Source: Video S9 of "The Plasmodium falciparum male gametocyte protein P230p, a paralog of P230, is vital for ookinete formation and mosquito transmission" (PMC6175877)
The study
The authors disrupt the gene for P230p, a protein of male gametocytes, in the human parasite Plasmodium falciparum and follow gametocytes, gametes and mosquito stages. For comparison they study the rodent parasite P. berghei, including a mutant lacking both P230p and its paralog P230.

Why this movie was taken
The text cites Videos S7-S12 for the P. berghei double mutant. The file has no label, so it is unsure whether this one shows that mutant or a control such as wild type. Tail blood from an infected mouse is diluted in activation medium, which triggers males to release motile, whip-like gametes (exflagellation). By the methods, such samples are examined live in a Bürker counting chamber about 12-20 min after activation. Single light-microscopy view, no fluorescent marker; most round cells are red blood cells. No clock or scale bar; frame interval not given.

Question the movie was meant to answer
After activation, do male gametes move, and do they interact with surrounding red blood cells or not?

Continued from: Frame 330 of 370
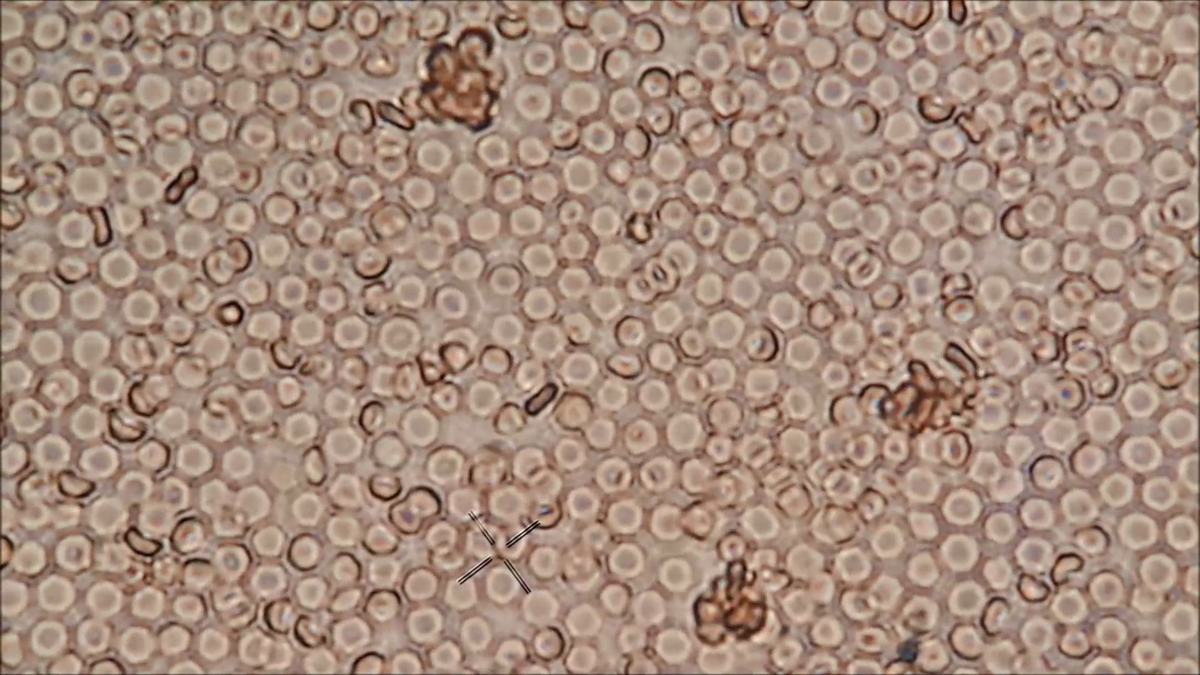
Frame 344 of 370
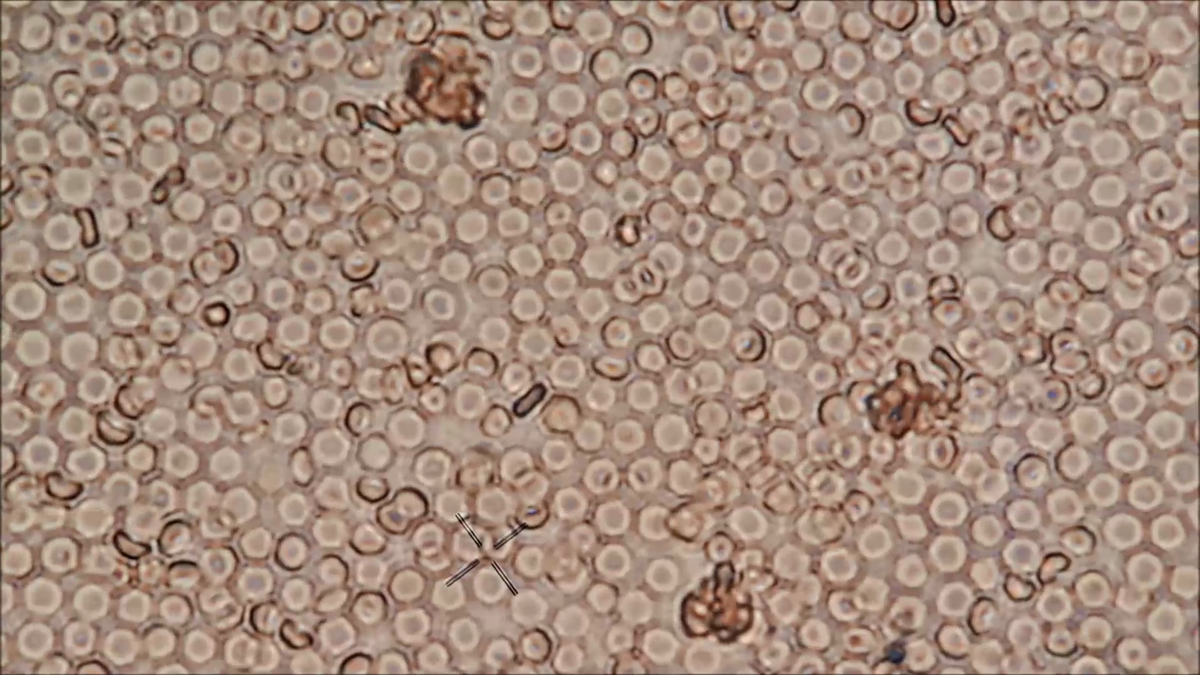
The red cells of the upper cluster are drawn inward again while their base holds, so beating gametes are probably still shifting the pull among them. The rounded lobes along its top persist through the first half of the interval, then sink into a ragged, blocky mass with softer outlines. The lower cluster does the opposite: its base spreads into separate lobes around a pronged stalk, as if several attached cells were being turned or pulled outward. The right-hand cluster's narrow folds pack more tightly, and the rod-like cell beside it ends slightly hooked but is not clearly joined.

Far from the clusters, one dumbbell-shaped red cell loses its even dark rim late in the interval and becomes a paler, two-lobed shape, while another on-edge rod and the surrounding cells stay as they were. It has probably rolled passively, since it turns without repeated rocking, though a brief touch by an unseen gamete cannot be excluded. No cell clearly joins or leaves a cluster, and binding remains inferred.

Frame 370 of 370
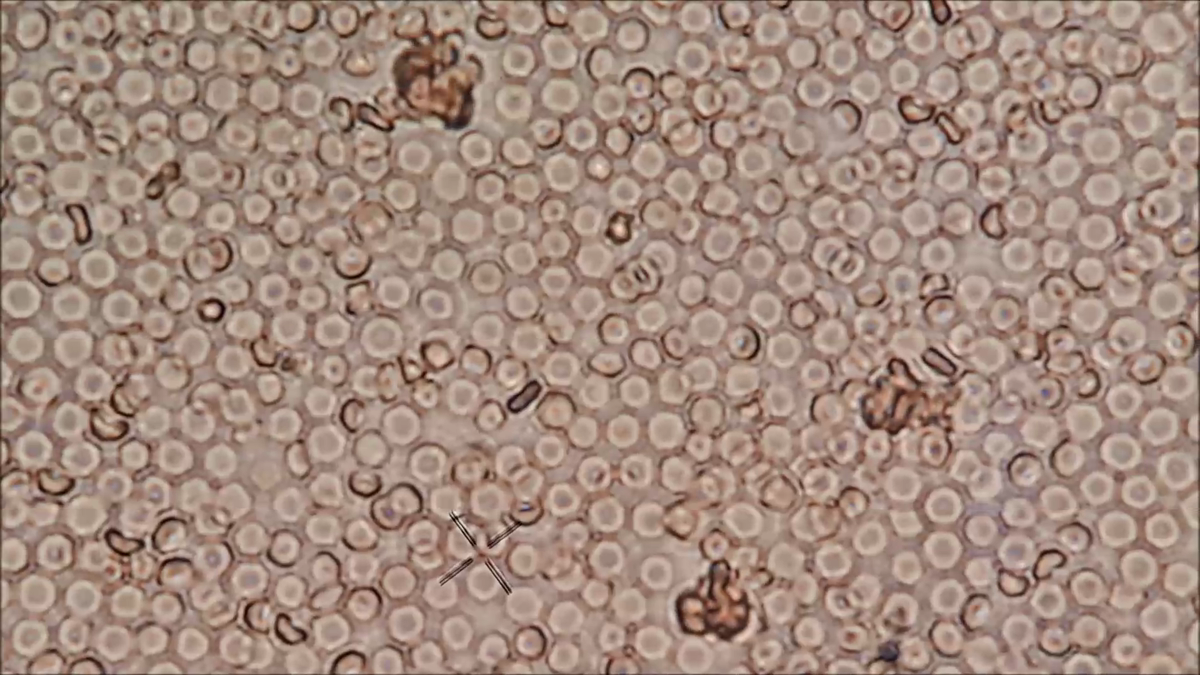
Red cells in all three clusters are still being pulled about as the recording ends, so the beating gametes probably driving this have not run down. In the upper cluster, the ragged, blocky mass reopens midway into curved folds along its top and outer side, which last to the end over a dense base. The right-hand cluster broadens as its packed folds separate. The lower one keeps its pronged stalk, while one attached cell swells into view as a broad, pale lobe, probably turned face-on.

The rod-like cell beside the right-hand cluster loses its hook and ends straight, with a clear gap, so the hook was not the start of attachment. The red cell captured by the upper cluster is still in place at its flank. Distant cells only share the drift.

Lasting cohesion under shifting force, and the capture and holding of a free cell, favour male gametes that move and hold red cells, though neither gametes nor contacts were ever resolved. If this is the double mutant, P230 and P230p would be dispensable for that binding in P. berghei, which would extend what is known for males lacking P230 alone [PMC2851734]; if a control, it is the expected behaviour.

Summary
Activated *P. berghei* male gametocytes build axonemes and release whip-like gametes. In other work, these grip neighbouring red cells and form exflagellation centres. Here three red-cell clusters are present from frame 1, within a mostly single-layered field. The gametes are never resolved, so their work is inferred from the red cells.

All three clusters are reshaped from within from the start, the lower one least. The upper one opens and closes repeatedly: upright folds at frame 52, a V of loops at 111, lobes at 200, curved folds at 370. Its base mostly holds, suggesting cells anchored at a shared site, tugged outward and recoiling. The lower cluster alternates between prongs and a narrower stalk, is quiet from about frame 110 to 200, then reactivates at about 205-230. The right-hand cluster follows its own course, stretching out a stalked knob around 112-118 and forming a star by 196.

The upper cluster also captures a free red cell. This round cell at its flank is pressed from about frame 28, comes free by 108, is jolted across a visible gap around 118-132, touches again at 134, is bent into a hook, and is carried along the flank by 156. It stays there to frame 370. No cluster breaks up. The surrounding layer mainly drifts, although a few cells tip. Activity continues to frame 370. The frame interval is unknown, so rates cannot be given.

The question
Largely answered. Lasting, local reshaping makes motile male gametes likely, most clearly in the upper cluster at frames 18-37, 52-78, 98-111 and 247-283. The capture of a free red cell at frames 134-156, and its retention, is the best evidence that they interact with surrounding red cells; clusters that hold together under shifting force agree. Contacts are not resolved, and cells sticking to each other or to the residual gametocyte could contribute. No free-swimming gamete was detected, though one that touched no cell could be missed. Recruitment is rare: only this one cell clearly joins, and the rod-like cell near the right-hand cluster still has a gap at frame 370. The genotype is unknown. Similar clusters reshape in the companion films S7, S8, S10 and S12, and *P. berghei* males lacking P230 alone form centres about as often as wild type (72-90% against 76-92% of exflagellating males) [PMC2851734], so active clusters do not reveal which line this is.

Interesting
1. One flank cell is pressed, freed, then captured for good, while other free cells close by never join. Contact alone may be too little, and lasting capture may need a gamete to bind firmly or wrap the cell. I am confident of the sequence, unsure of the cause. High-speed imaging with a membrane dye on gametes and red cells would show whether a gamete bridges to the cell at each contact.

2. Before capture, that cell jumps by about a quarter of its diameter across a visible gap (frames 118-132), while its neighbours hardly move. A gamete extending from the cluster could be tethering it, although tilt may exaggerate the jumps. Moderately sure of the movement, unsure of the tether. Phase contrast with a tubulin label should reveal an axoneme in the gap.

3. The upper cluster's outer cells move repeatedly while its base stays put (frames 61-111). The anchor could be the residual gametocyte with gametes still attached. Moderately sure of the pattern, unsure of the anchor. Tubulin and DNA labels could locate it, and an axoneme inhibitor should stop the cycling.

4. Activity is uneven between clusters, and the lower one revives after a lull (about frames 110-200). Gametes may beat in bouts, or tire and be replaced by newly released ones. Low confidence, since turning out of view could mimic a lull. Tracking labelled axonemes per cluster in three dimensions would separate these.

